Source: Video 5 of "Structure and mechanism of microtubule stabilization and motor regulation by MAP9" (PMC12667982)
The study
The authors use purified proteins, cryo-EM, simulations and cultured neurons to examine how MAP9 binds microtubules and what it does to microtubule dynamics and to the motors kinesin-1, -2, -3 and dynein.

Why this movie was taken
It is one of the single-molecule motility assays, with no cells. Microtubules are fixed to a glass surface and are not shown in a colour of their own. The only signal (white on black) is the dye LD655 on K560, a truncated, constitutively active human kinesin-1 (KIF5B, amino acids 1-560). MAP9 is not visible in this channel. Motility assays were run in buffer with 2 mM ATP and imaged by TIRF microscopy. Three panels, left to right, labelled in the frames: KIF5B alone; KIF5B + MAP9 (40 nM); KIF5B + MAP9 (80 nM). Frames are 200 ms apart, 250 frames; the printed clock runs from 0 to 49 s. Scale bars 10 µm.

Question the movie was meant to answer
Does MAP9, at either concentration, change how kinesin-1 binds to and moves along microtubules?

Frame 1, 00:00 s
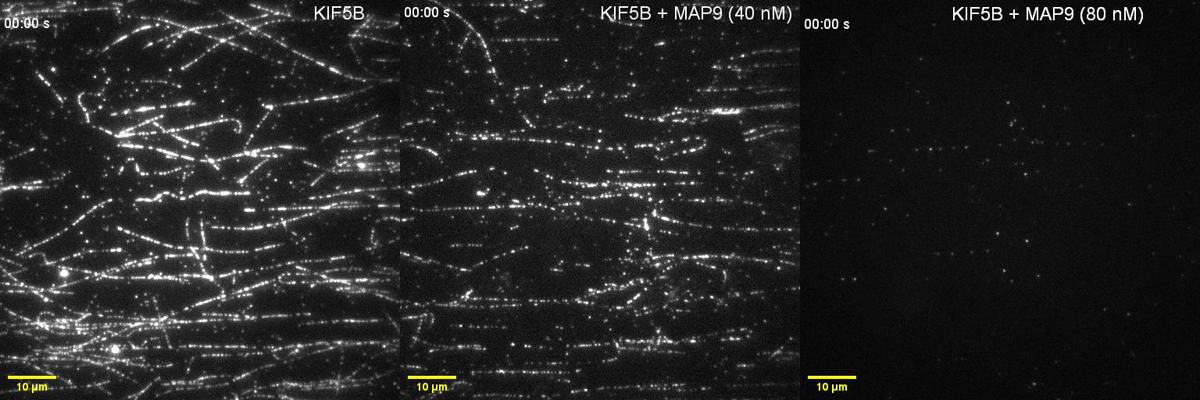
Kinesin-1 is a two-headed motor that walks toward the microtubule plus end, taking an 8 nm step for each ATP it hydrolyses. In other work a constitutively active KIF5B walked at about 0.9 µm/s and stayed bound for about 2 s (PMC7305210). K560 lacks the autoinhibitory tail, so any MAP9 effect here should act on how the motor engages or walks along its track, not on switching the motor on. MAP9 could occupy or shield the tubulin surface the motor heads need, which would reduce landing, shorten runs or slow stepping.

At the start, motors in the KIF5B-alone chamber load the microtubules heavily: closely spaced LD655 spots, merging in places, trace whole filaments. With 40 nM MAP9, motors still mark many filaments, but as more separated beads. With 80 nM, only scattered spots remain, some in faint rows that probably mark microtubules. This fits MAP9 crowding the lattice and excluding kinesin.

Motors on the glass between tracks are also far scarcer, and single spots dimmer, at 80 nM than in the other two chambers. Exclusion from the lattice alone would not do that, so less labelled motor, blocked glass or different display scaling probably contributes. Occupancy also reflects both landing and dwell time, and a single frame separates neither and shows no movement.

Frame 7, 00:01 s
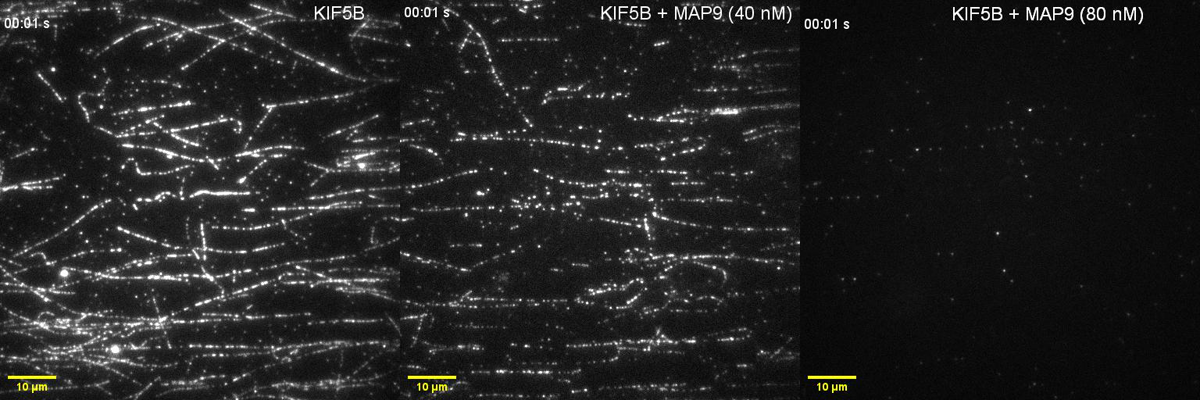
Motors rearrange within a second while the occupancy difference between chambers holds, but the KIF5B-alone chamber is already losing signal. There the same filaments stay loaded, the beads along them shift and regroup, and the motor signal on them begins to fall. Bleaching of motors that stay bound, or net departure, could cause the fall. At its usual speed a motor would cover only about 0.5-1 µm here, close to the bead spacing, so one second is too short to read a speed.

At 40 nM MAP9, the bead pattern also changes along persistent tracks, with no loss of total signal, so not all of these motors are frozen. At 80 nM, some spots vanish and others appear, including a new faint row at the left edge, while several spots on the long upper row keep exactly their places. The rows favour tracks being present but rarely occupied, which fits MAP9 limiting landing. The stationary spots lie in line on a track, so they are more likely motors paused on the microtubule than protein stuck to glass.

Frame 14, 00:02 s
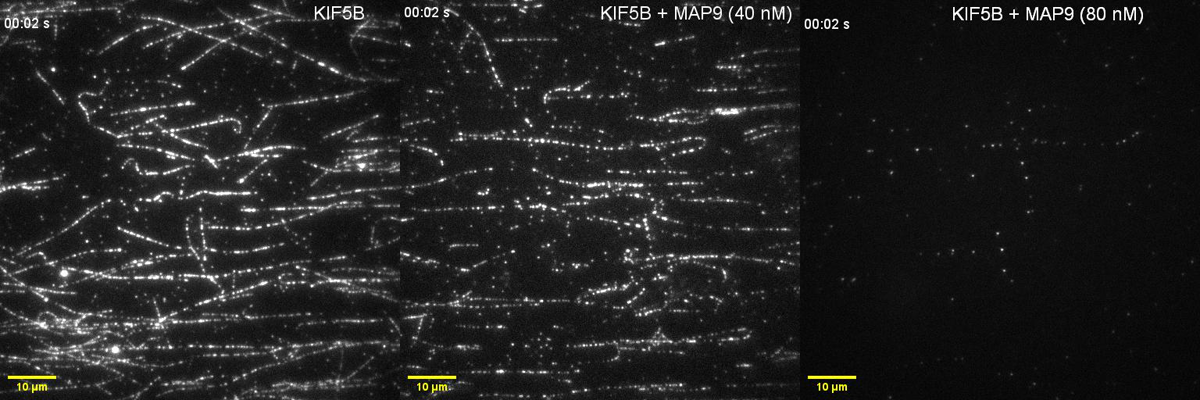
Kinesin-1 keeps turning over, but at 80 nM MAP9 many of the bound motors are standing still. Motors now mark one long row more completely, including a gently bent end, while the faint row at the left edge has largely faded and a short row lower in the field and a steep one right of centre have become clearer. This strengthens the case that microtubules are present and that MAP9 leaves them accessible to occasional motors. Several spots on the long row have not shifted since the start. A motor walking at about 0.9 µm/s would have moved well over a micrometre in this second alone, so these are probably motors held or paused on a crowded lattice. Fewer landings and slowed walking may therefore act together.

With KIF5B alone, one short, nearly continuous stretch of motors resolves into separate beads, probably as motors walk apart or detach, and the overall signal keeps falling. At 40 nM, beads keep rearranging along the same tracks.

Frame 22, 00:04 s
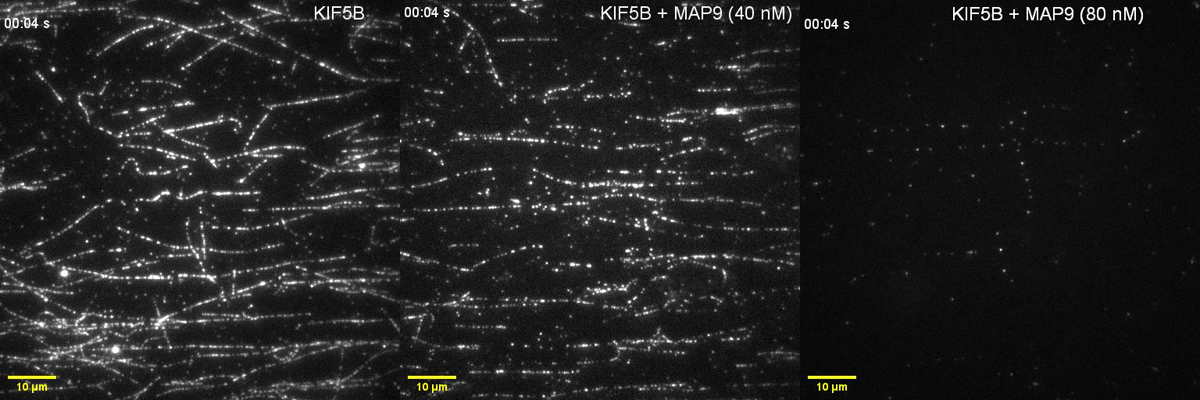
In the KIF5B-alone chamber the motor signal on the microtubules is by now down by roughly 15% from the start, while at 40 and 80 nM MAP9 it has not fallen. The heavily loaded chamber is therefore not at a steady state: long-bound motors are bleaching or leaving faster than new ones replace them.

At 80 nM, motors now pick out a second row more fully, above and roughly parallel to the long bent one. This suggests the microtubule was there all along but mostly empty, so MAP9 probably restricts landing without blocking it everywhere. A few spots lower down hold position throughout; they do not lie along a row, so they are more likely stuck to glass and should not count as transport. Spots that hold position within the rows are better read as paused motors.

At 40 nM, motors fill in one gently curved track while some neighbouring stretches thin out, consistent with landing and departure at scattered sites. With KIF5B alone, beads shift along fixed filaments in a consistent direction on each, as expected of plus-end-directed stepping, while some spots stay put, so walking and paused motors share the same track.

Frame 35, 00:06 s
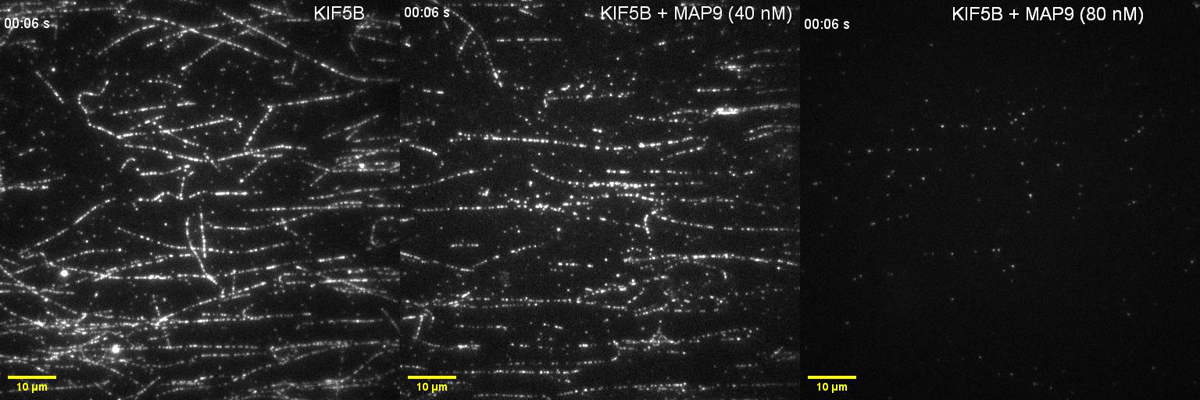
With KIF5B alone, motors stream along a short steep microtubule that links the central, nearly continuous stretch to the filament above it. A few spots marked the same line at the start, so the filament was already there and mostly empty; over about two seconds motors string out along it. Those that can be followed move down toward the central stretch, which tells its polarity. Nearby, one of two steep filaments is now marked along its whole curve, and a hooked end farther up is partly marked. Neither has moved: their lines coincide with the earlier ones, and only the motors on them change. The overall signal in this chamber goes on falling.

At 40 nM MAP9, motors pick out a short, steep track in the central region, which fresh landing explains.

At 80 nM, the steep row and the right part of the long row thin out, while the upper row keeps several motors. MAP9-coated tracks thus still admit occasional binding, and the motors that do bind often sit still for seconds.

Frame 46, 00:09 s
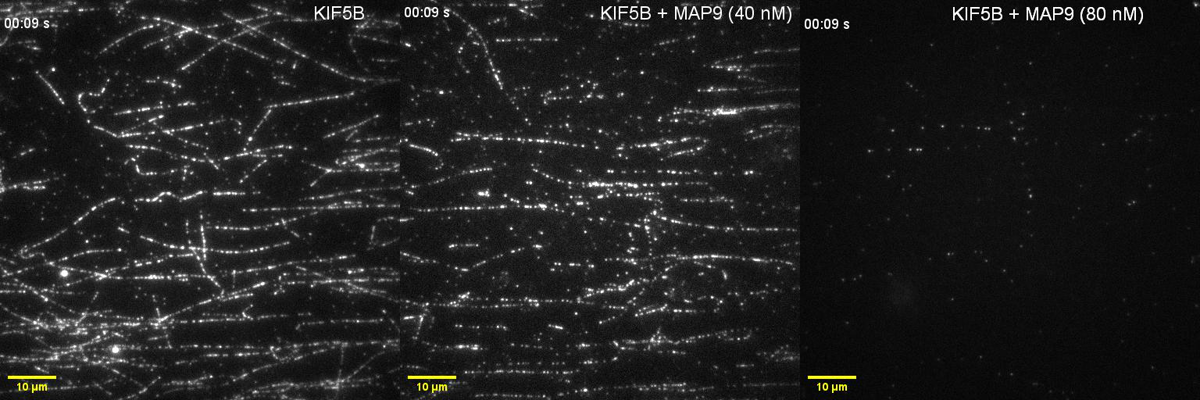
With KIF5B alone, the steep link above the central stretch empties again. Most of its motors are gone within about a second and only a short upper piece remains marked, on the same line as before. The link is only about 5 µm long, so motors walking off or detaching without prompt replacement could clear it. The curved filament beside its straighter neighbour is less fully marked, and the hooked end farther up shows more of its bend; both keep their positions, so motors come and go on held microtubules. The nearly continuous stretch now shows more distinct beads, weakening the idea of a permanent jam. Motor signal in this chamber is down by more than a quarter since the start.

At 40 nM MAP9, the total signal has not fallen. Motors extend the steep track near the top and mark more of the filament beside the bright cluster, so binding still turns over.

At 80 nM, the upper row persists, some of its spots having stood still for seconds, while the lower row loses several. MAP9 apparently keeps binding rare rather than abolishing it, and the motors that bind advance little.

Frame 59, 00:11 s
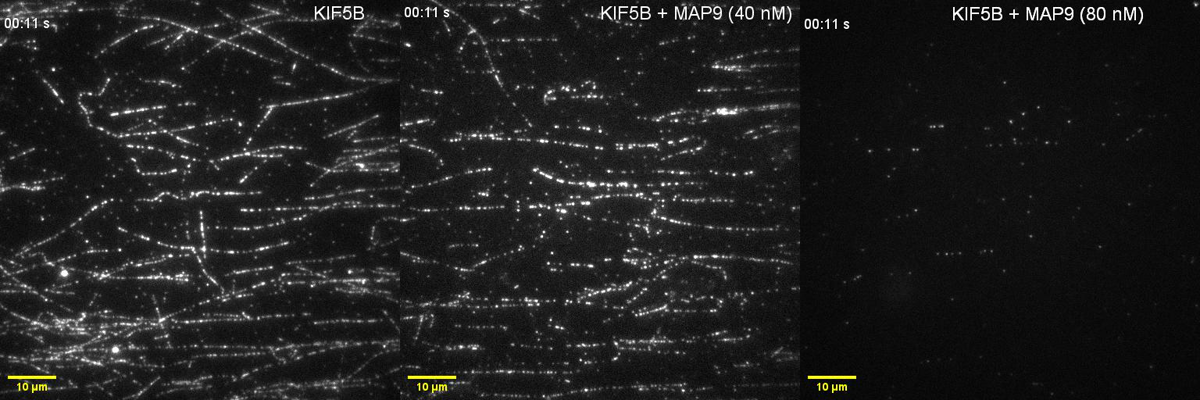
At 40 nM MAP9, kinesin-1 redistributes locally within seconds. Motors progressively fill the curved left end of a central track until it is nearly continuous, while a gap opens in the long track just below and a descending branch fills and then thins. MAP9 at this level therefore has not sealed off these stretches. Landing plus stepping could fill and empty them, as could uneven, exchanging MAP9; MAP9 is invisible here, so I cannot choose.

A compact bright cluster on the left, a few micrometres long, holds its place and dims over about a second, from a nearly continuous bar to a few separate spots. This looks like motors thinning on a short microtubule, since the remaining spots keep its outline.

At 80 nM, several motors mark the short lower row again, where motors had sat a few seconds after the start, and remain for over a second, while the upper row thins. Rare, scattered access persists, and the dwell argues against MAP9 ejecting every motor on contact. KIF5B alone still marks the most spots, but its signal is about 30% lower than at the start.

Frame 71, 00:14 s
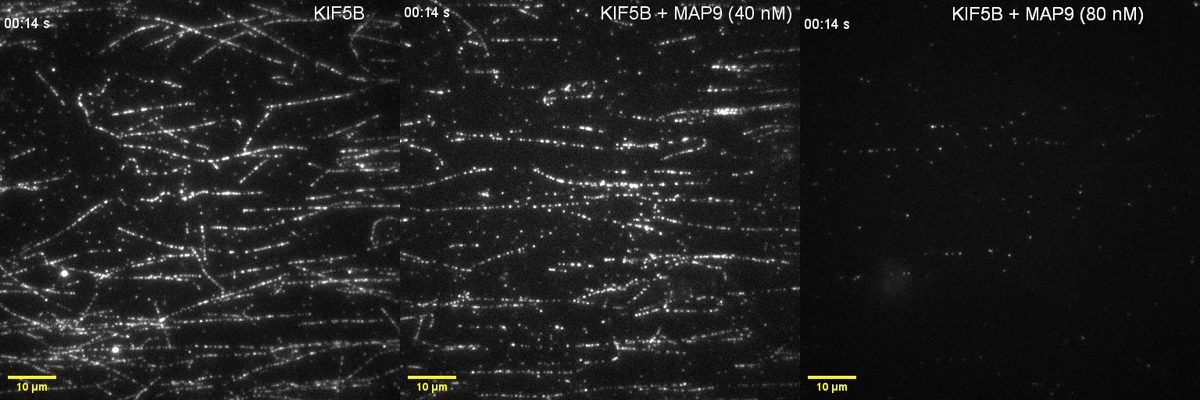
At 40 nM MAP9, kinesin-1 reverses part of its recent redistribution while its total signal stays constant. Motors on the curved left end of the central track thin back to separate beads, the gap in the long track below refills, and a descending row gains motors near the central-right cluster. The compact cluster on the left also brightens again. These stretches span several micrometres, whereas K560 at its usual speed would walk only 2 µm or so in this time, so landing and detachment along the lattice probably contribute more than a moving queue. Such reversibility argues against permanent sealing by MAP9 at this level. The steep track near the top keeps only a few motors.

At 80 nM, motors still mark the short low row and add spots to the left part of an upper row, so access stays rare but recurrent. Several of the spots already present have not moved. A diffuse glow nearby brightens, probably an out-of-focus aggregate rather than track binding. KIF5B alone stays well loaded though fading, with spots again marking the steep central link at its old position.

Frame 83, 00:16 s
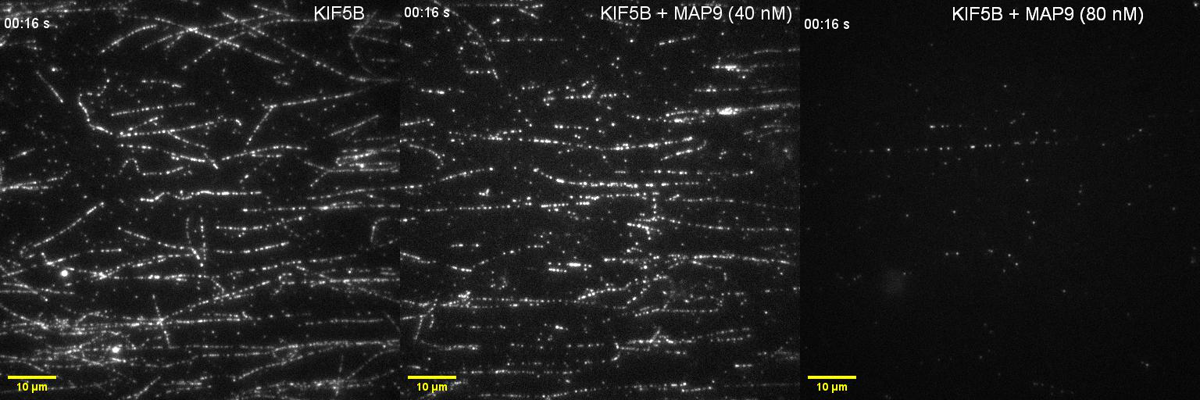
At 80 nM MAP9, kinesin-1 gains its fullest marking yet of one long track. The patchy upper row becomes a nearly regular string of about 20 spots tens of micrometres long, mostly over the last second. The string is made of two kinds of motor. More than half of its spots have held their places for over three seconds, some since the start of the recording; the rest are new arrivals that fill the gaps, scattered along the row. Separate landings explain this better than a queue advancing from one end, because a motor walking at its usual speed covers only 1-2 µm in this time. MAP9 therefore leaves scattered sites open along much of this microtubule, and many motors that reach it seem to be held there.

At 40 nM, motors close a gap in the upper central track and fill a steep row near the central-right cluster, and they thin from the hooked end beside that track.

KIF5B alone continues to fade. The steep central link empties again without shifting, as motors leave it and are not promptly replaced.

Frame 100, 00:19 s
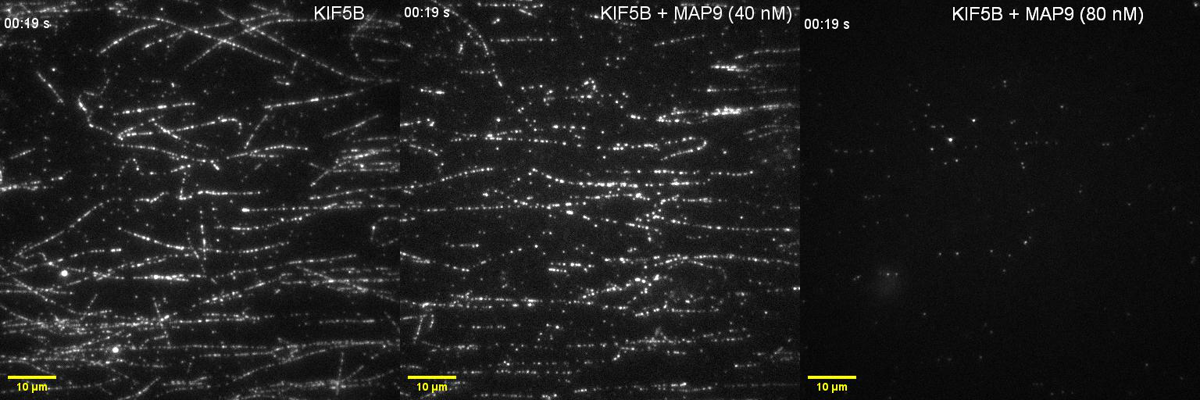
At 80 nM MAP9, kinesin-1 loses much of the marking it had just gained on the long upper track. Motors thin out patchily over about two to three seconds, mainly along its centre, and only short rows near the left end and right of centre remain. The spots lost had mostly stayed a second or two, a normal dwell for KIF5B, and were not promptly replaced, which fits MAP9 limiting landing. Those that remain at the left end and right of centre have mostly been in place far longer, several for more than five seconds, without advancing. The same microtubule therefore carries briefly bound motors and motors that are held. A very bright isolated spot appears above the track in the last second and is probably on glass.

At 40 nM, motors fill a descending branch that joins the long central track to the central-right cluster, while the steep row there breaks up. Binding thus still turns over locally.

With KIF5B alone, motors mark the steep central link again as the left part of the adjoining stretch fades. Both lie where they did before, so this is motors redistributing between fixed filaments.

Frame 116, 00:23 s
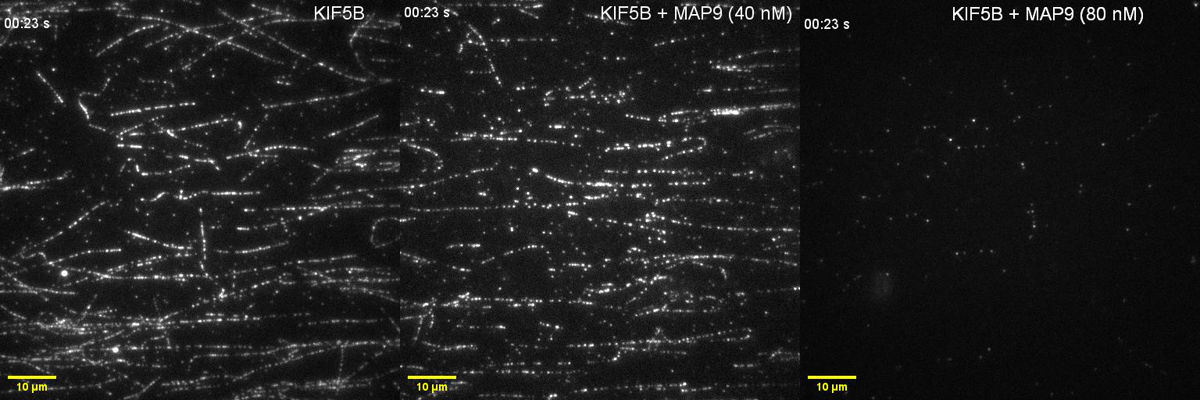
At 40 nM MAP9, kinesin-1 reloads one place it had recently thinned from. Motors again crowd the curved left end of the central track into a nearly continuous line, with a bright spot staying at its tip. Motors arriving and pausing at a microtubule end could produce this, but repeated landing would also fit. The descending branch breaks up meanwhile, and a faint arched track fills lower down, so MAP9 still permits local turnover. The total signal here has not changed, whereas KIF5B alone has lost more than a third of its starting signal. The gap between these two chambers has therefore narrowed, and by now it measures MAP9's effect poorly.

At 80 nM, several motors mark part of a steep row right of centre by about 22 s, while the long upper row stays patchy. Some of the steep-row spots were already there and stationary. The brightest isolated spot dims without moving, as expected of a stuck, multiply labelled particle bleaching.

With KIF5B alone, the steep central link empties as motors return to the left, kinked part of the adjoining stretch. The kink is the filament's fixed shape, seen whenever motors mark it.

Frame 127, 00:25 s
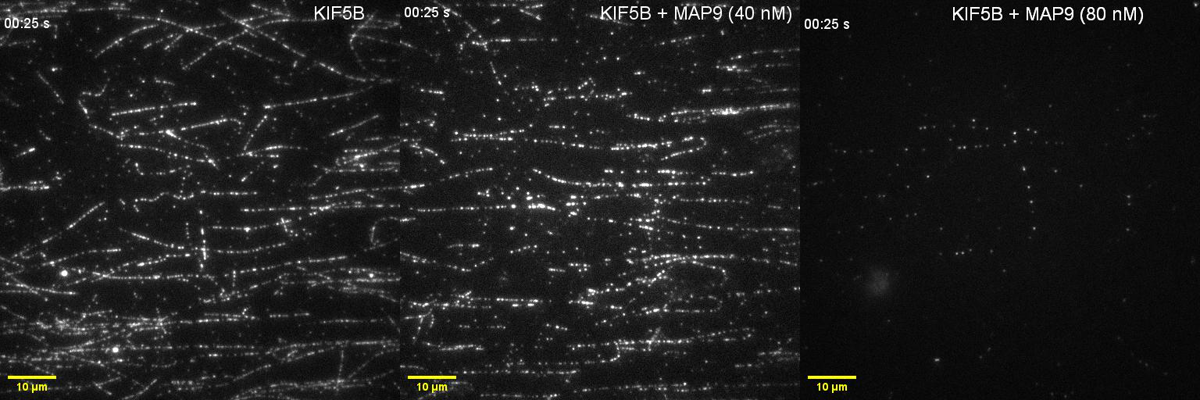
At 40 nM MAP9, kinesin-1 shifts its heaviest local loading onto the left part of the long track below the curved one. From about 24 s, motors there merge into a bright, several-micrometre cluster, while the curved left end thins to separate beads and the bright spot at its tip fades. That loss weakens the idea that motors are stably held at this end. The new cluster could be a MAP9-poor patch admitting many landings, or motors slowed where filaments cross or meet an obstacle.

At 80 nM, motors extend the steep row upward toward a spot already present, and mark two upper rows more fully. The same set of tracks is used throughout: new motors arrive sparsely among a few that have stood in place for many seconds, again fitting limited landing on microtubules that are present.

With KIF5B alone, loading goes on declining slowly. The adjoining stretch loses motors from its kinked left part again, and motors pick out a steep segment farther up and to the right, another fixed microtubule that is marked at some times and not others.

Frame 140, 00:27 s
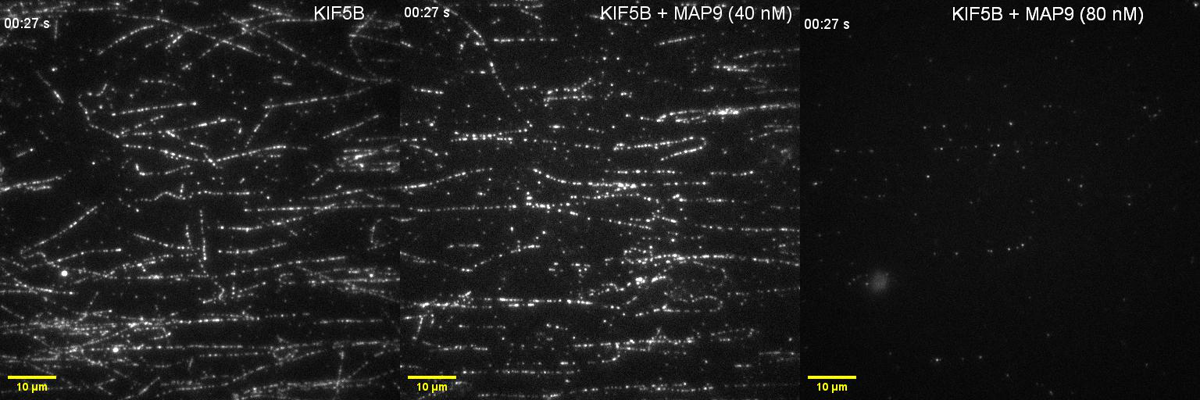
At 40 nM MAP9, kinesin-1 moves its heaviest local loading back to a place it had thinned from. The several-micrometre cluster on the lower long track breaks into separate beads over about two seconds, while motors refill the curved left end of the track above and stay there. That loss argues against a lasting obstacle or a stably MAP9-poor patch. Motors also mark the descending branch again, so binding sites remain reusable.

At 80 nM, about three of the five bright motors on the steep row go within roughly half a second, while one bright neighbour stays for another second and fainter ones persist. The staggered loss shows motors detaching or bleaching on a microtubule that stays at the glass. Motors then mark an upward-curving row lower down and remain to the end of the interval, while the upper rows thin. This row continues the line of the steep one, so the two are probably one J-shaped microtubule occupied in different parts at different times.

With KIF5B alone, loading fades slowly; motors shift between the paired steep filaments and return to the kinked left stretch, all at their old positions.

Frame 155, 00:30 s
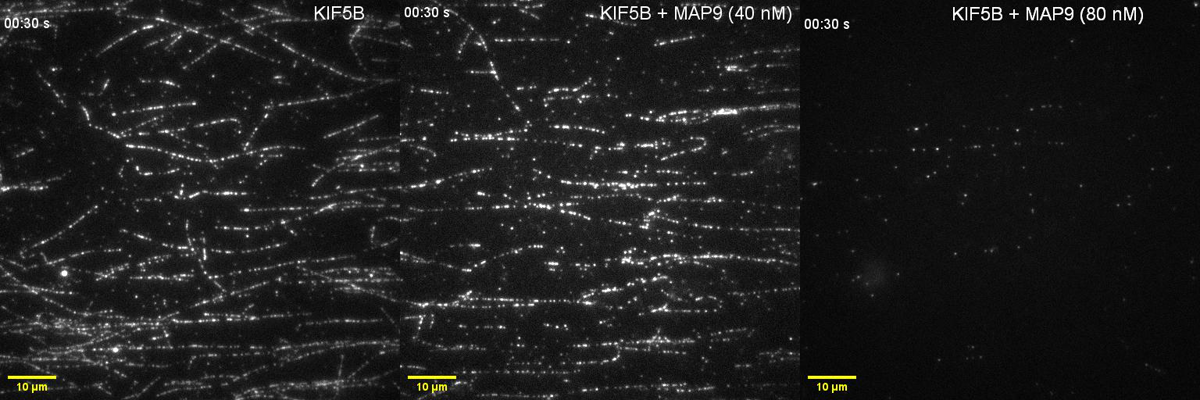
Kinesin-1 keeps turning over, and at 80 nM MAP9 new motors join long-standing ones on tracks used before. From about 29 s, motors appear at scattered positions along the long upper row until it can again be followed for tens of micrometres, alongside a short row above it. Nearly half of the spots on it have been in place for more than four seconds, and a few since the start of the recording; most of the others arrived within the last second or so. Separate landings beside held motors explain that better than motors walking in from one end. The lower, upward-curving row thins and rearranges but keeps several spots throughout, so some motors there dwell for seconds without advancing.

At 40 nM, motors join two isolated patches above the central tracks into a sloping row. The curved left end of the central track thins, briefly refills, then thins again, so this site gains and loses motors within a second or so.

With KIF5B alone, motors mark the lower, diagonal part of one of the paired steep filaments, and the kinked stretch is sparsely marked again. These are changes in which parts of fixed microtubules carry motors.

